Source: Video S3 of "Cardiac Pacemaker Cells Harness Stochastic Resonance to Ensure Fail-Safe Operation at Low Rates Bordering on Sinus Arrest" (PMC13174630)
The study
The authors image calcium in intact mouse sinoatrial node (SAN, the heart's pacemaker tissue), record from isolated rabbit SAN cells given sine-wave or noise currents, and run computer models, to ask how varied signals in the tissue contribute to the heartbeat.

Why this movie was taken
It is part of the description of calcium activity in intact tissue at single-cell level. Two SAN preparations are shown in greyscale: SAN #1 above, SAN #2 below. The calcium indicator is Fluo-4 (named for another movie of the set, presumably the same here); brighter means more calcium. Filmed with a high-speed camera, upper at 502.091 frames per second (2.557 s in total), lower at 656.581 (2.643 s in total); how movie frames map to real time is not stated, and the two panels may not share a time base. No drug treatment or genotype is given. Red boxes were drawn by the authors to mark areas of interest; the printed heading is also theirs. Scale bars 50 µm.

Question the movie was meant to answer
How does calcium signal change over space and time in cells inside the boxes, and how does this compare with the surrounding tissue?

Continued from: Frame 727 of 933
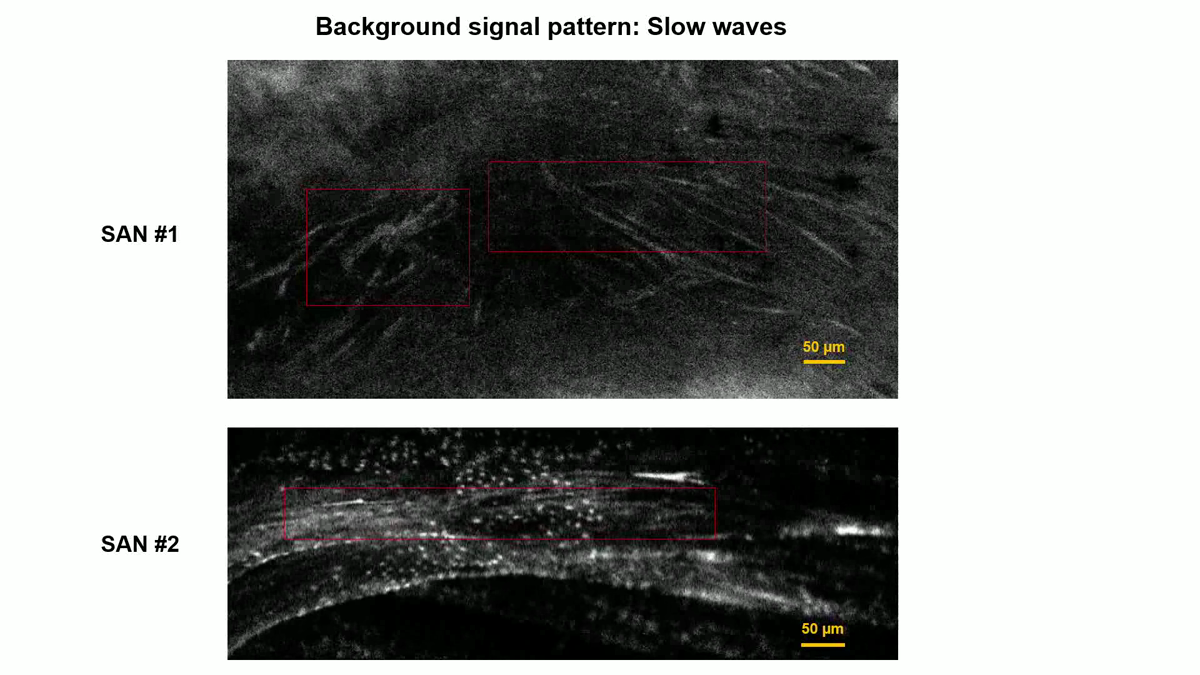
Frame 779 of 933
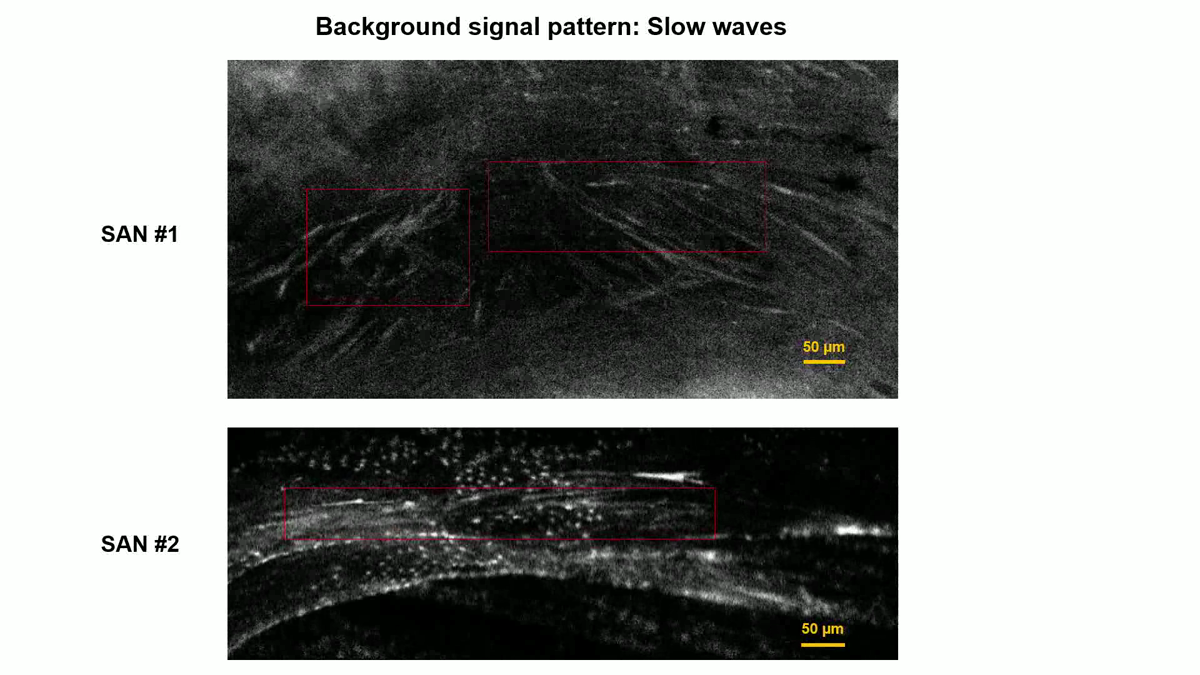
In SAN #2's box, a wave leaves the neighbourhood of the persistently bright strand as the bundle fires at frames 731 and 761. Just beyond that strand, a bright front appears by about 740 and moves steadily away, at about 0.6 µm per frame. The spot clear at 771–775 is this front in passing, and it is no longer at that place later because it has moved on. The same stretch carried waves at about 130–220 and 460–560, so the strand has refilled twice. The double front below the strand dies out by about 750. Toward the far end of the box, another wave starts leftward near 770, from the stretch that launched fronts near 55 and 450. Steady travel through beats fits calcium passing from one ryanodine receptor cluster to the next.

SAN #1's panel is still replaying, showing its frames of about 39–91 again. Its beats at 749 and 775, the segment bright in the left box to about 760, the streak at 768–773 and the two-ended signal in the right box's upper cell are therefore the same events seen before, not recurrences.

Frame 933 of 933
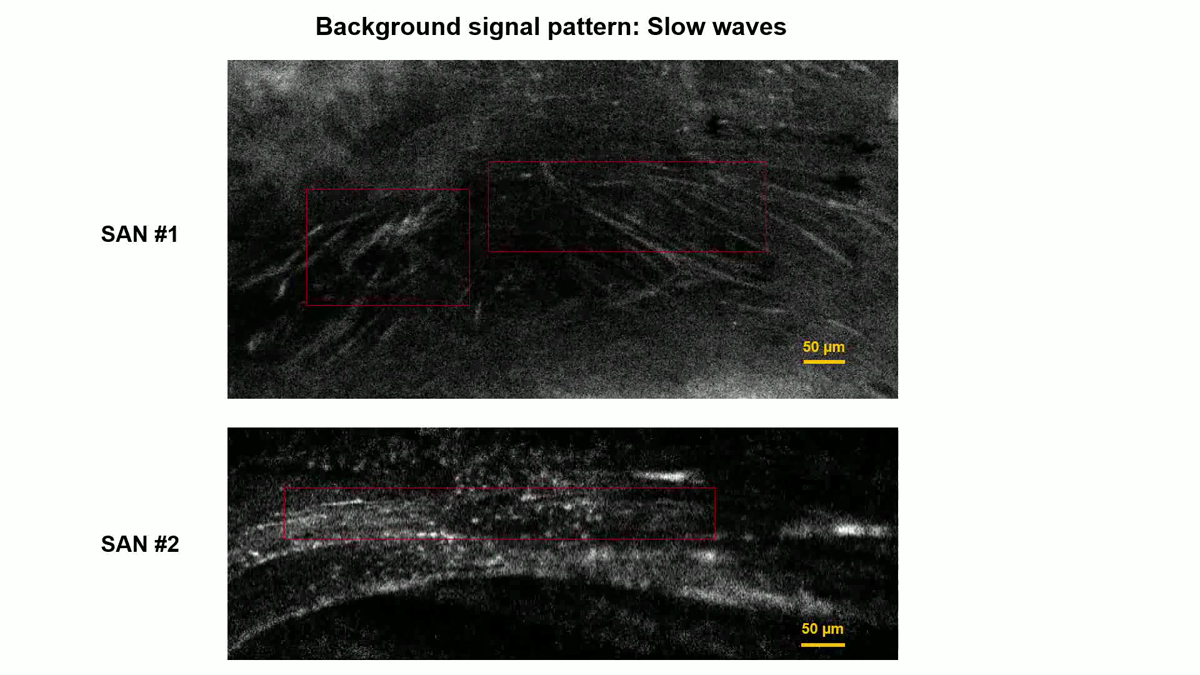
SAN #2 keeps its coupled beat to the end, peaking at about frames 791, 821, 853, 883 and 913, while its boxed strands carry more waves. The leftward front near the far end travels about 60 µm between 770 and 870, through three beats. A strand among the round spots carries a shorter wave at about 823–875. On the curved strand a front sets out near 881 and is still moving leftward at 931. It began earlier waves near 190, 395 and 615, so it repeats after about 200–270 frames. At 933 SAN #2's panel returns to its own first frame, so that image is not a new state.

SAN #1 continues its replay, of frames of about 91–245. Its beats, the left-box segment at 911–914 and the streak below at 917 are the events of about 221–229 again.

Overall, boxed cells take part in, or lie among, tissue that shares each beat, and many of them also carry slow waves that cross beats at a steady pace. In SAN #2 nearly all strong waves lie in the box; in SAN #1 many also run outside the boxes, and some local releases stay in place.

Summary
Coupled pacemaker cells share an action potential that triggers calcium entry and sarcoplasmic reticulum release; SERCA and sodium-calcium exchange then clear it. Fluo-4 shows this beat throughout, every 26–27 frames in SAN #1 (from frame 5) and 30–31 in SAN #2. Cells below SAN #1's left box fall to half in about 4.5 frames, those inside in 6–7.

Slow calcium waves run along single cells or strands at mostly 0.5–0.8 µm per frame for up to 60–90 µm. They cross several beats without being reset. SAN #1's recording restarts at frame 691, so its later events repeat frames 1–245; SAN #2 restarts only at 933. If one run equals the stated recording, a frame lasts about 3.7 ms in SAN #1 and 2.8 ms in SAN #2. The beat would then recur every 0.1 s or slightly less, fast for an isolated node, and waves would travel at roughly 150–290 µm/s, above the 50–100 µm/s reported for isolated ventricular myocytes (PMC13754233). SAN #2's first 40 or so frames seem slowed.

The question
Answered for space and time, not for function. In SAN #1's left box, an oblique cell launches waves near 35, 191, 341 and 527. In the right box, one cell's two fronts meet mid-cell near 110, 320 and 535; another carries a single front at 185–285 and again from 655; a bright wave crosses a long cell at 301–439. In SAN #2's box, waves recur on the curved strand (190, 395, 615, 881), and other sites send fronts both ways (187, 430, 703). The surrounding tissue mainly follows the beat. In SAN #2 nearly all strong off-beat signal lies in the box; in SAN #1 about half does, and similar waves run just right of and above the right box. Some local releases stay in place. Nothing here tests whether waves influence firing.

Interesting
1. Waves keep their course through beats, although a beat that emptied the store should stop them. Perhaps these cells release little with the beat, or the beat's glow there comes from cells above and below. That they cross is nearly certain; the reason is not. Imaging store and cytosolic calcium together at higher optical sectioning would test this.

2. The cell at the left edge of SAN #1's right box carries waves but shows no beat transient above its surroundings. It may be a non-firing pacemaker cell, as described in the node (PMC9780451), or not a myocyte. Confidence is moderate that it does not fire, low on identity. Voltage imaging followed by HCN4 and interstitial-cell staining would tell.

3. A thin streak well below SAN #1's left box lights 13 times in the first 690 frames, every 44–62 frames (mean 55). It drifts through the beat's phase, so it is not simply skipping alternate beats. The rhythm is fairly certain, its source unknown. Ryanodine receptor or IP3 receptor block, in a longer recording, would separate the candidates.

